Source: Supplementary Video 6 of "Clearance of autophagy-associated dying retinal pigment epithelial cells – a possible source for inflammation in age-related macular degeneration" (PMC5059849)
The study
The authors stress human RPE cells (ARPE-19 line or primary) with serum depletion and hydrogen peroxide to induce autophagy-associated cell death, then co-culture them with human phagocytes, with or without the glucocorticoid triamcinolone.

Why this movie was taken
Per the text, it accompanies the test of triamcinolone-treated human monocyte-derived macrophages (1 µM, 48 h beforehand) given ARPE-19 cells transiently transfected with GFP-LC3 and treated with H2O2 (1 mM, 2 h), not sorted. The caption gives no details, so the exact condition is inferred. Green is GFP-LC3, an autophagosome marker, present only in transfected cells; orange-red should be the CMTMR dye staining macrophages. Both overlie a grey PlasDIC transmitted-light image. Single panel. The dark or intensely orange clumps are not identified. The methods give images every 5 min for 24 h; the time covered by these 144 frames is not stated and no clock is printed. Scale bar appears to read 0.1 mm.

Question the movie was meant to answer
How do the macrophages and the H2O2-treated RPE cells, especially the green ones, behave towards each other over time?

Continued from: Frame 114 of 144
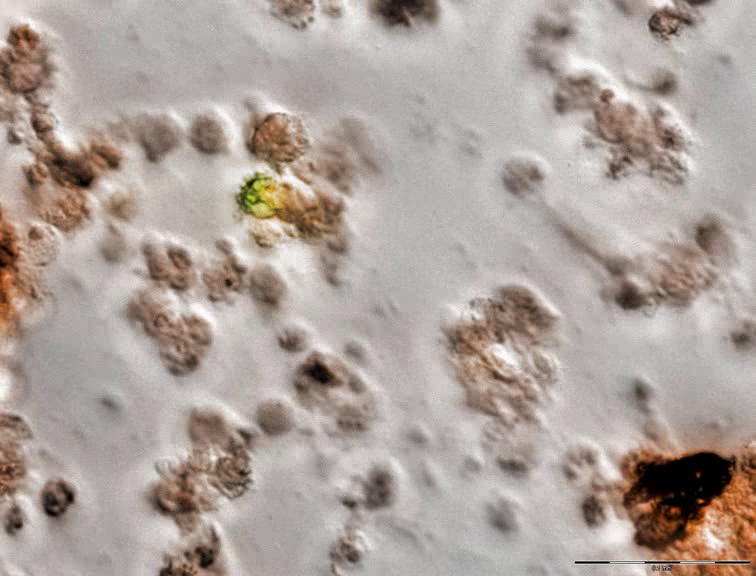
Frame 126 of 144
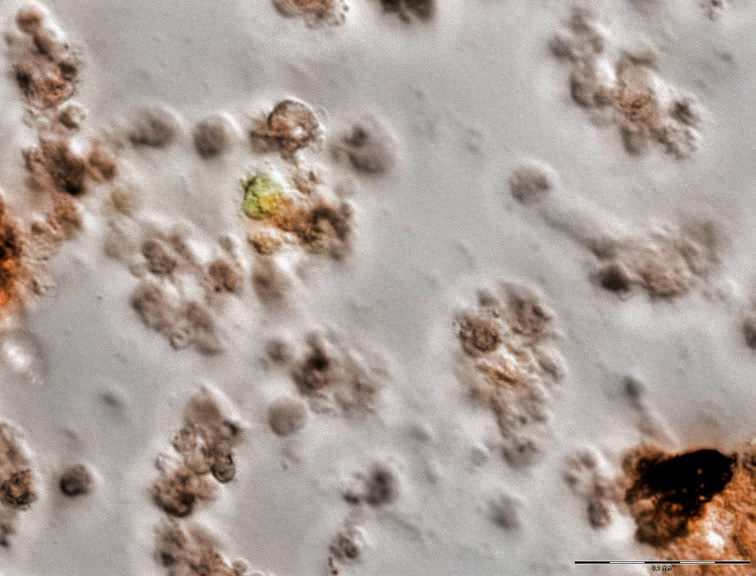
The last bright GFP-LC3 cell now loses signal gradually, unlike the earlier cells that emptied within about two frames. It first rounds up, still bright, then pales over several frames while keeping a granular body and a zone of mixed signal against its CMTMR-positive neighbour, presumably a macrophage. A slow leak through a failing membrane, quenching or proteolysis in acidifying compartments, bleaching or focus change could all cause this. Partial wrapping remains possible, but most of the target still protrudes and the neighbour gains no clear GFP load beyond the contact.

The granular cell above separates into two bodies, then overlaps again and ends with a round, sharply outlined body beside a darker crescent. That could be one cell riding over another, a vacuole or an engulfed cell. In the mixed cluster, the gap I called persistent narrows almost to closure as cells shift across it and one round cell becomes distinct. The long process broadens while its ends remain connected, which favours a living cell extension over a passive retraction fibre.

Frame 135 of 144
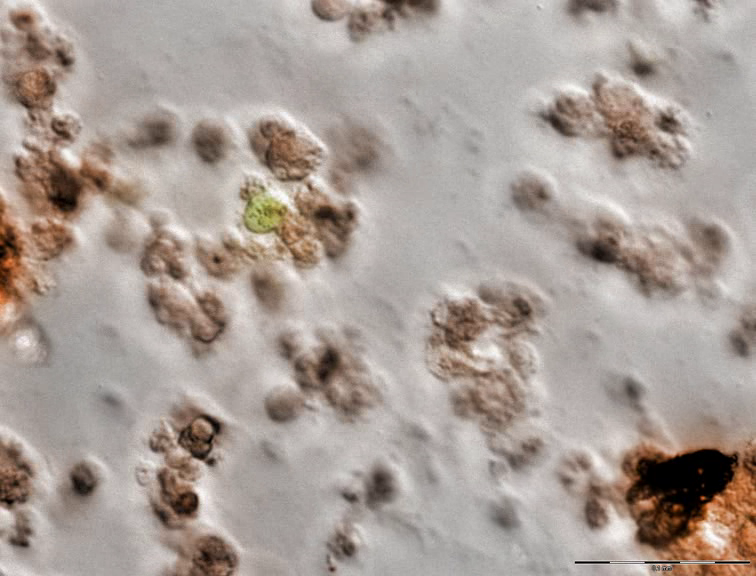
The contact between the last GFP-LC3 cell and its CMTMR-positive neighbour, presumably a macrophage, loosens without either being consumed. The neighbour keeps its strong signal for about half the interval, then loses roughly a third of it over about four frames and breaks into paler, granular lobes still touching its target. It remains clearly labelled, so spreading, a change of height or partial leakage fits as well as lysis. A separate small granular body beneath the pair, also CMTMR-positive, pales more completely into thin debris. The GFP cell outlasts both: its fading does not continue to extinction, and it ends as a compact, still-labelled body with dark granules or vacuoles and a cap of small blebs along one edge. The zone of mixed signal shrinks to a small patch at the contact as the neighbour moves off, so it was probably mostly overlap, which weakens my partial-wrapping suggestion.

The cell above briefly spreads into lobes, then contracts into a granular oval beside a smaller body, favouring shape change or overlap over engulfment. The mixed cluster's gap reopens as its ruffling cells shift outward. In the lower-left group, a dark-rimmed round body ends within an angular dark outline, possibly engulfed, possibly just overlapped.

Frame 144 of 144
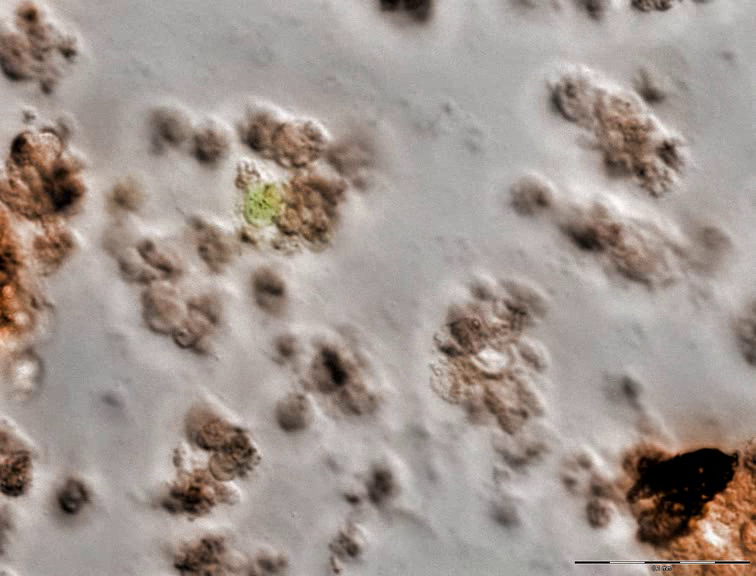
The last bright GFP-LC3 cell holds a fairly smooth outline and steady GFP at first, then late in the interval becomes patchier and ragged, with pale granular material along its margins. Its overall signal hardly falls, so this suggests blebbing or surface fragmentation of a cell that has not yet emptied. The CMTMR-positive granular cell at its flank, the presumed macrophage, gathers into a compact, strongly labelled ball and then spreads into a broad mass pressed against the target. Such coordinated contraction and spreading argues that it was not lysed when it paled earlier. The debris below remains uncleared. The mass gains no clear GFP, and the target is still outside it.

In the lower-left group, the round body I called possibly engulfed darkens and turns granular within about two frames, and a smooth pale cell becomes distinct beside it. Phagosome maturation could darken cargo, but a vacuolated cell or shifting overlap fits equally well.

Over the whole movie, then, presumed macrophages repeatedly touch and sometimes stay with GFP-LC3 cells, yet most targets end by abrupt signal loss, probably rupture, without demonstrated engulfment. Some targets first gain CMTMR-channel signal. Without an untreated comparison here, triamcinolone's effect cannot be judged.

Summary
Macrophages normally find dying cells by cues, bind them, wrap them in actin-driven membrane and digest them. Here peroxide-injured RPE cells, a few carrying GFP-LC3, lie among motile cells, some CMTMR-labelled and presumably macrophages. Times are frame numbers: 144 frames would be 12 h at the stated 5-minute interval, or 24 h if the film spans the stated full period.

Through frame 47, motile cells probe, leave and return, while most GFP-LC3 cells remain distinct and bright. The left GFP cell steadily gains CMTMR-channel signal, mostly by frame 21. One weakly labelled cell stays against the brightest target from about frame 27 until after that target empties. Between frames 47 and 88, four GFP-LC3 cells lose most of their signal within about two frames each (near 51, 62, 73 and 85; the second leaves a haze that fades until about 74). At least two balloon first, and none is visibly captured, so membrane rupture is likely. The doubly labelled cell breaks down into patchy material that vanishes at frame 94. One presumed macrophage loses CMTMR abruptly near frame 101. The last bright GFP-LC3 cell fades partly by about frame 120, then holds its signal but becomes ragged, and at frame 144 is pressed against a granular, CMTMR-positive mass.

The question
Partly answered. Presumed macrophages approach, touch and sometimes stay with GFP-LC3 cells (frames 8–37, 106–144), but many contacts break, and I see no convincing cup, sealed phagosome or lasting GFP gain in a phagocyte. The best engulfment candidate lasted one frame, 47. Most GFP-LC3 cells instead end by sudden signal loss, and contact cannot be shown to cause it. Two other GFP-LC3 movies of the study, whose conditions are not stated, also lose nearly all their GFP cells, some of them abruptly, so this fate is not peculiar to this field. Flow cytometry in related work did find uptake of peroxide-treated RPE cells by macrophages, moderately raised by triamcinolone for dying RPE cells (PMC6412543), so engulfment of unlabelled cells or small fragments may simply be missed here: clusters overlap, weak CMTMR blurs cell identity and acid can quench GFP. Triamcinolone's effect cannot be judged without a matched untreated movie.

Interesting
1. The brightest GFP-LC3 cell crumples within one frame (52), reswells by about 63, bulges a smooth lobe by 69–70 and empties by 75; a later cell balloons a pale lobe (82–84) just before it empties. This may be failing volume control before lysis. I am confident of the sequence, moderately of rupture. Test: add a membrane-impermeant DNA dye and an acid-stable LC3 tag, with z-stacks, to separate rupture from quenching and defocus.

2. Some GFP-LC3 cells gain CMTMR-channel signal while still outside any visible phagocyte: the left cell by frame 21, and a central one at about 68–80. The upper GFP cell gains almost none, which argues against bleed-through. Dye or labelled protein leaking from macrophages may enter dying cells; overlap or autofluorescence could also contribute. Confidence in the gain is fairly high, in its source low. Double label alone would then overstate engulfment. Test: image the targets with unlabelled macrophages, and with medium conditioned by labelled ones.

3. The mixed cluster visibly gathers (41–47) with ruffling edges, and the area occupied by cells shrinks from about 57% at frame 15 to 43% at 144, though the number of separate groups does not clearly fall. Macrophages may corral debris too large to engulf singly; loss of small debris from focus and settling could also contribute. Confidence in compaction is moderate, in purpose low. Test: track clustering without macrophages or with actin or integrin inhibition.

